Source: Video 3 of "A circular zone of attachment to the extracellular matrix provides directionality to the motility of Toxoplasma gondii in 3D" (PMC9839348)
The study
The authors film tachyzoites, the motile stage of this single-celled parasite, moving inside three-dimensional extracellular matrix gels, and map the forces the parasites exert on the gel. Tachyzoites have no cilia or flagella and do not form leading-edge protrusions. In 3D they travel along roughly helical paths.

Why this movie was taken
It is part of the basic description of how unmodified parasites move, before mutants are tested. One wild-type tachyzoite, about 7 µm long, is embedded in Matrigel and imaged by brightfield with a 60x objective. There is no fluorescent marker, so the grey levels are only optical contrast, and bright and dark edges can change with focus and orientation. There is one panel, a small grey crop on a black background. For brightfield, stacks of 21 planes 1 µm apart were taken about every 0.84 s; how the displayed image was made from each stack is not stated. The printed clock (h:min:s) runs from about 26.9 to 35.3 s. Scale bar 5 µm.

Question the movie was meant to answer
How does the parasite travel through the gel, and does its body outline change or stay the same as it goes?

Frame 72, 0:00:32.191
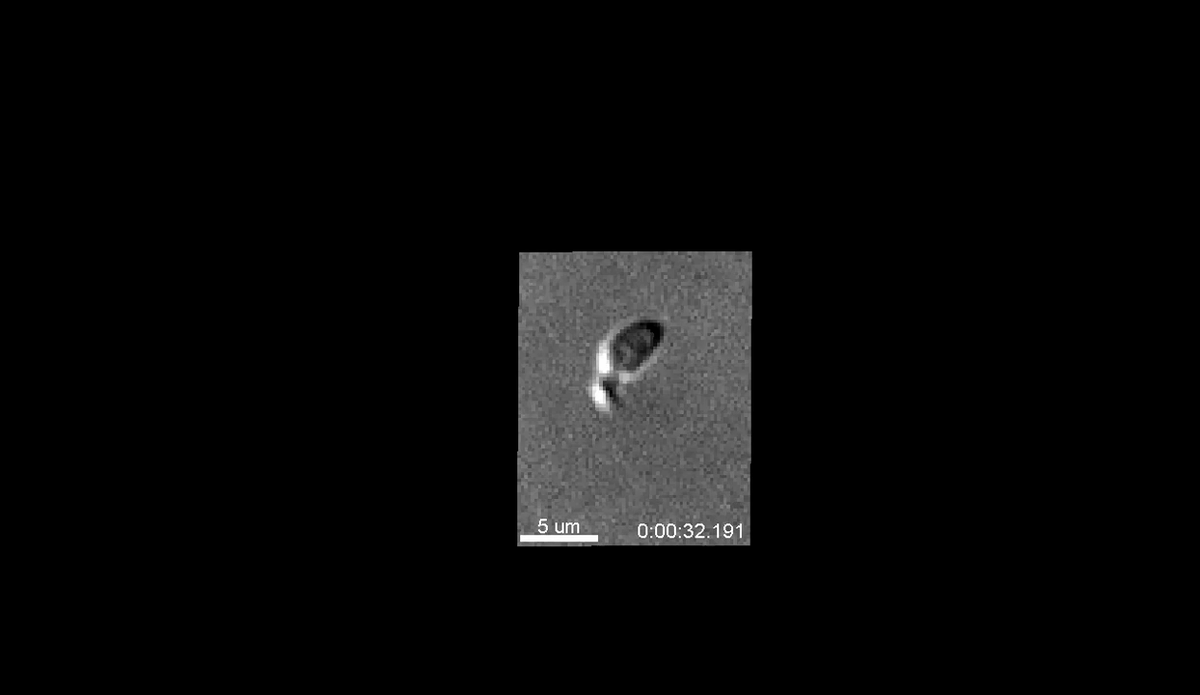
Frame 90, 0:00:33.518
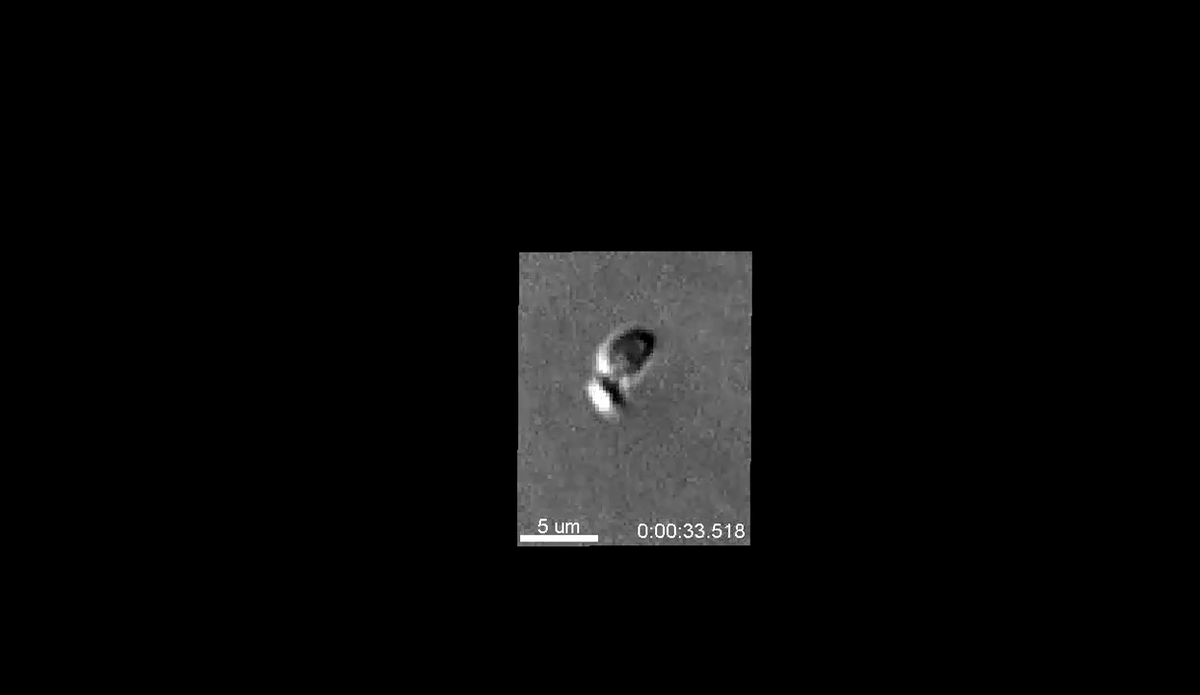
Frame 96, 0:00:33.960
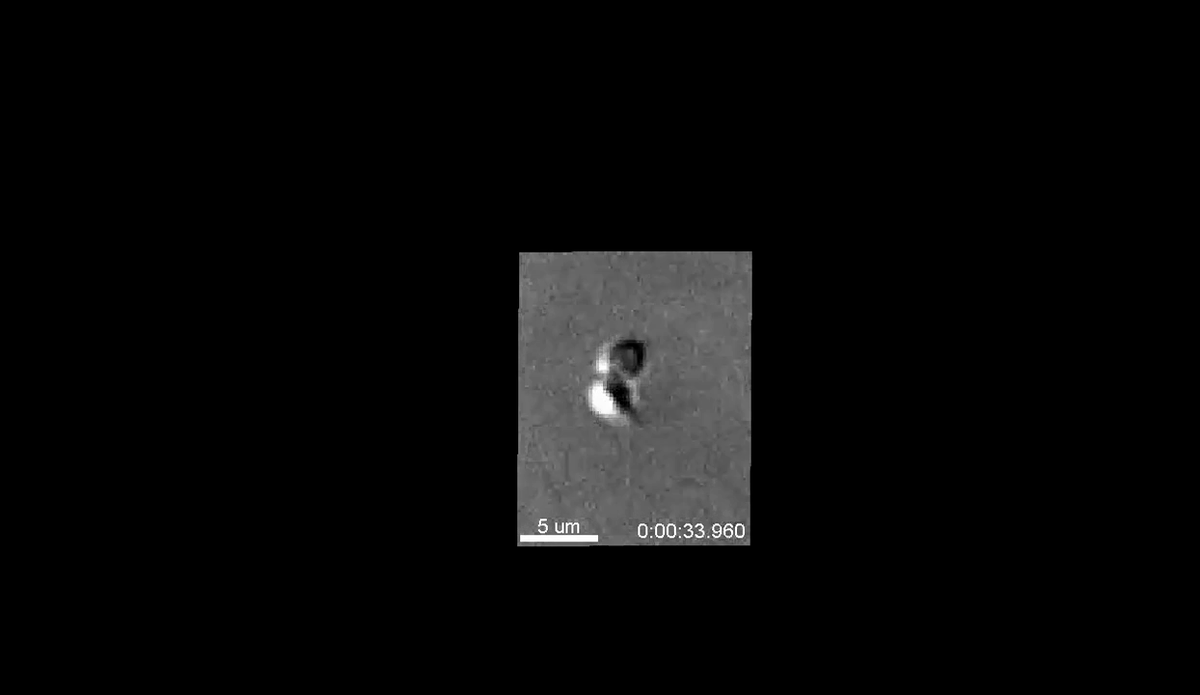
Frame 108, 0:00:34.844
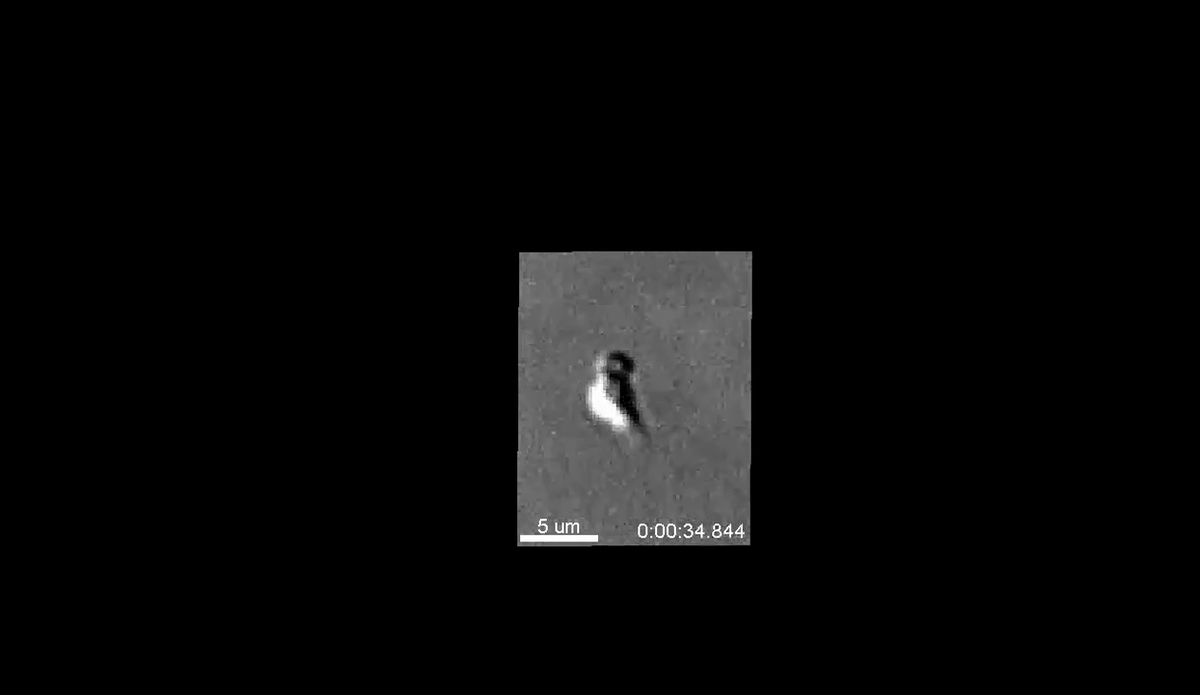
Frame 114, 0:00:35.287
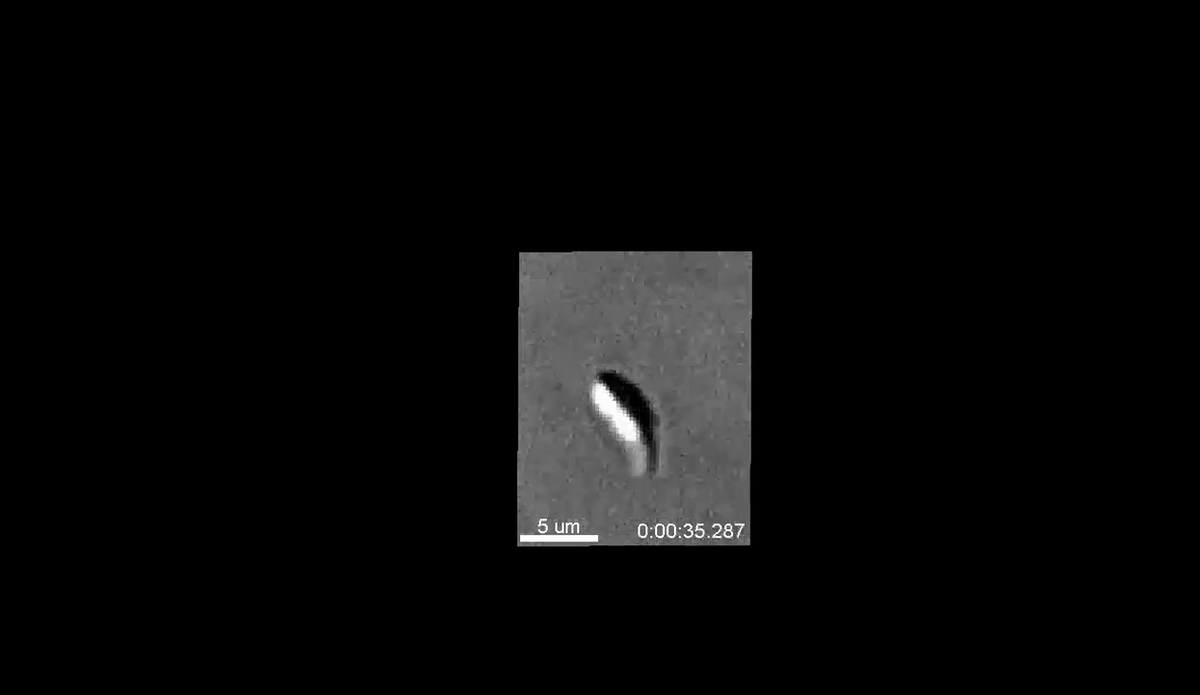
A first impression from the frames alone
Body passes through a constriction that stays fixed in the gel. Seen: the notch holds its place within about 0.3 µm while the blunt end advances several µm. The portion behind shrinks, the portion ahead grows, and the waist vanishes when the rear reaches the site. A feature that runs the whole body length cannot be permanent cell anatomy. Inference: myosin A may drive a circumferential adhesin ring rearward over the cell, like the junction of host-cell invasion but with no host cell present. A tight gel pore would give the same outline.

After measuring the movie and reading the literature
Parasite squeezes through a waist fixed in gel
In one film of one Toxoplasma parasite moving through a gel, the body passes through a narrow waist that stays almost still in the picture, which is the main finding the source paper already reports and explains.

A waist that travels the whole length of a moving cell needs explaining. The first reader saw one in a Toxoplasma tachyzoite and suggested an active ring of attachment or a tight gel pore.

What could not be tested comes first. This movie has no gel marker and no label for adhesins or actin, so it cannot show force direction or what the ring is made of. The background was too plain to rule out small drift. My outline measurement did not separate wild type from knockouts: it fired at bends and poor outlines in both knockout movies and in frames of this movie without a waist.

The waist itself is real, in one event of one parasite. The movie repeats images, so the event rests on about six independent pictures. The narrow front end leads downward, and the rear body empties past a notch into a growing front half. On the left flank the notch stays within 0.26 µm in the three clearest images and within about 0.6 µm over the event, while the rear edge advances 2.6 µm by frame 110 and 3.8 µm by the last image. On the right flank it shifts sideways by up to 1.6 µm, perhaps because body width changes (inference). The outline is notched on both sides at the waist in three of five images.

By eye, the waist repeats in two of two usable wild-type movies, and is absent in two of two knockout movies, one parasite each.

The source paper supplies the decisive tests. The gel moves in toward the constriction, including three further examples, where a pore would push it outward. All 99 wild-type parasites made at least one constriction per body length. Knockouts of myosin A or MIC2 move without detectable constriction or force, and the nucleus narrows as it passes. I put the attachment ring at about 85%, the pore at 10%. That myosin A carries adhesins rearward at this ring remains inference.

None of this is new. Figure 1C comes from this movie, and the text calls the constriction stationary relative to the matrix and like the invasion junction. The authors discuss the pore alternative and cite fixed constrictions in malaria ookinetes; even the change of speed past mid-body is plotted. Squeezing of body and nucleus through a ring is known from host-cell invasion. The reader rediscovered the paper's central result.

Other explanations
1. Passive squeezing through a gel pore, about 10%. For: same outline and fixed position; the source says Munera Lopez et al. 2022 proposed it. Against: a pore should push gel outward, but displacement is inward; a pore should also constrict knockouts, not reported.
2. Optical effect of a bent or tilted cell crossing focal planes, about 4%. For: contrast differs strongly between the halves; knockouts bending round a corner also give notches, and the two-sided outline test fires there too. Against: dark body cores separated by a gap, and nuclear narrowing seen with an independent fluorescent stain.
3. Permanent anatomy or a waist carried with the cell, under 1%. Against: rear edge travels 2.6-3.8 µm while the left-flank waist moves at most 0.6 µm.
4. Repeated-frame or display artefact, under 1%. Duplicates inflate the apparent sampling, but the distinct images progress in order.

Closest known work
PMC9839348 (source, opened): same movie, same observation, same main inference, and the force and mutant tests the first reader proposed. Nothing is left as new.
PMC6893294 (opened): Toxoplasma entering host cells through a ring junction; body narrows from 2.5-3 to 1.5-2 µm, nucleus squeezed, F-actin ring in 76% of wild-type cases. Same: body passes through a ring. Differs: host cell, not gel.
PMC11934331 (opened): tachyzoite and bradyzoite motility; no match for 'constriction'.
PMC4169498: search result only. Munera Lopez et al. 2022 and Freyvogel 1966, Zieler and Dvorak 2000, Vlachou et al. 2004 (fixed constrictions in ookinetes) are known only through the source's citation; two searches did not retrieve Munera Lopez.

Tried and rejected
Local-thickness waist detection missed most waists because halos fill the notch. Concavity measurement on Videos 9, 11 and 12 first segmented the scale bar and clock; repeated with the bar excluded it found the waist in Video 9 but also false pairs in both knockouts and in the main movie's control frames, and segmentation of the knockouts was poor, so it cannot support absence there. Drift registration was uninformative.

